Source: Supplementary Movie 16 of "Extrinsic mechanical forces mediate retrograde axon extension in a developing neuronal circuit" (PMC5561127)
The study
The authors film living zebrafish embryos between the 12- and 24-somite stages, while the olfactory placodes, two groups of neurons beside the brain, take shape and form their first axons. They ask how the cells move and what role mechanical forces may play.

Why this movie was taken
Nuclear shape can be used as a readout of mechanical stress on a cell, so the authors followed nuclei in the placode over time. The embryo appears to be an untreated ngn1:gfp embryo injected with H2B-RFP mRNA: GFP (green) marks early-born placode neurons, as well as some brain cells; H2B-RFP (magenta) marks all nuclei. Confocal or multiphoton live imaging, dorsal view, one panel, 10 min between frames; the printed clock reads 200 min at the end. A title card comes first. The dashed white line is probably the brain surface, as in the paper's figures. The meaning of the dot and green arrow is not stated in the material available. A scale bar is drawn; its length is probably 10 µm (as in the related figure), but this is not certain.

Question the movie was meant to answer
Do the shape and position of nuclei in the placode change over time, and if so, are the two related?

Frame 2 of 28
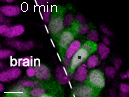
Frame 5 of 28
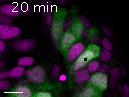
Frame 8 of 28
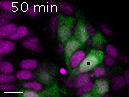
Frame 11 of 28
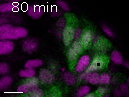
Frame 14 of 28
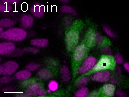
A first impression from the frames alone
The nucleus catches up with a cytoplasm-filled lateral front. Seen: at 0-50 min a broad GFP-rich, H2B-RFP-poor cap lies lateral to the nucleus. It thins over 60-100 min, and by about 140 min the nucleus nearly fills the soma. By eye, the lateral cell edge advances less than the nucleus over the movie. Inference: part of the lateral nuclear displacement may be translocation within the cell, behind a leading cytoplasm and ahead of a trailing process. Nuclear deformation could then reflect intracellular pulling or pushing as well as tissue stress. The notes treated the cell and nucleus as moving together.

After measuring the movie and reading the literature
Neuron's nucleus shifts sideways inside its own cell
In the two young fish smell neurons that could be fully measured while moving away from the brain, the nucleus travelled further than the cell's outer edge and came to fill a cytoplasm-filled end; what drives this was not tested.

What is missing comes first: no membrane label, 3D stack or perturbation with a nuclear readout was available, and no stationary control cell was measured. The cause is therefore inferred.

Olfactory placode neurons leave the brain surface sideways while a thin attached process becomes the axon. The source paper treats this as passive displacement of cell bodies and reads nuclear rounding as release of mechanical stress. The first reader noticed that the nucleus seems to catch up with a cytoplasm-filled outer end.

That is there in the pixels. In Movie 16 the nucleus moved 23 pixels from the brain and the outer edge 13, while the distance between them fell from 9.6 to 1.6 pixels at every threshold tried. Drift cannot cause a within-frame difference. A faint red spot in the cap may be a neighbour's nucleus.

It repeats in the two other movies that could test it. In Movie 15 the gap fell from 10.0 to 4.2 pixels, though it rebounded to 6.3 midway; nucleus and edge advanced 20 and 14.5 pixels, and the cap has almost no red signal. In Movie 3, where the section follows the nucleus, it fell from about 11 to about 6 pixels in windows chosen after looking; the whole-series trend is not significant because a touching cell spoils later frames. So the gap closes in three of three cells and the nucleus outruns the edge in two of two. A second neuron in Movie 15, judged by eye, keeps a cap to frame 18. Fig. 8a shows the Movie 15 cap disappearing, uncommented.

The interpretation is partly supported: some nuclear displacement is movement relative to the cell. "Leading cytoplasm" is doubtful. In Movie 3 the cap exists during convergence, behind the nucleus (one cell, by eye). I favour an elongated cell that shortens and rounds until the nucleus fills it. Intracellular pulling is not shown. The paper's experiments lean against it: movement continues after axon cutting and in round, axonless colcemid-treated cells, and killing neighbours rounds 20 of 26 elongated nuclei. But none measured nucleus against edge, and myosin inhibitors did disturb central cells. Gap closure follows nuclear rounding in Movie 16 but not reliably in Movie 15. A reviewer had raised intracellular reorganisation.

Nuclei filling a cytoplasmic swelling are known in cortical neurons (PMC5532600). What remains new is the setting, retrograde axon extension, and the caution that in these cells nuclear tracks overstate edge movement.

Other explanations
1) Active nuclear translocation into a leading cytoplasm (dynein/LINC or rear actomyosin). For: elongated nucleus beside a swelling that it then fills; microtubule cage round somata; drug effects of myosin inhibition on central cells. Against: cap predates the lateral phase in the one cell followed, colcemid, no somatic myosin enrichment. Not tested directly. About 0.2.
2) Section or out-of-plane effect. For: RFP dip at frame 11, later GFP rise, single z-section, falling section area in Movie 16. Against: no step in the gap; same closure in Movie 15 and in Movie 3, where the plane follows the nucleus. The test needed, a 3D stack, is not available. About 0.12.
3) Cap is another GFP cell. For: weak RFP spot in the Movie 16 cap. Against: Movie 15's cap has mostly background RFP (about 9-20, nucleus about 130). Needs a membrane label. About 0.06.
4) Cytoplasm drained into the growing axon. Medial cytoplasm rises only 22 -> 35 px2 in Movie 16 against 75 px2 lost laterally, and stays 58 -> 58 px2 in Movie 15. Volumes not available. About 0.07.

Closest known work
Nearest: PMC5532600 (opened in passages), review of cortical migrating neurons: an elongated nucleus enters a cytoplasmic dilation, which is replaced by the nucleus. Same geometry and sequence; there it is cyclic, in a leading process, with known motors. Left as new: the measurement during retrograde axon extension in placode neurons, and, in one cell by eye, cytoplasm already present from convergence.
PMC5561127 (source, opened): same cells; nuclear rounding and somal displacement, no nucleus-to-edge distance found.
PMC8356022 (opened in passages): mouse photoreceptor nuclei move apically by dynein and drift basally, probably pushed by neighbours.
PMC11666240 (opened in passages): same placode in laminin mutants, nuclei used as cell tracks; no nucleus-in-cell measure in the passages read.
PMC11790904, PMC2791877 (abstracts only): membrane tension in somal translocation; actomyosin in zebrafish retinal nuclear migration.

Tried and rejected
Watershed nuclei failed in some frames (for example frame 4 at 0.4) and were replaced by the fixed-axis segmentation of a check. Drift and splices do not explain the gap; Movie 15 was not registered. Movie 3 whole-series trend not significant (rho -0.16, p 0.25) because the ray runs into a touching GFP cell; the windows used were chosen afterwards. A link between cap loss and nuclear rounding was dropped: Movie 16 rho 0.84, Movie 15 0.09-0.50. Movies 1, 4 and 13 could not test it. Not run: the Movie 15 green-dot cell (weak GFP), the second GFP neuron of Movie 15, and any non-moving control cell.

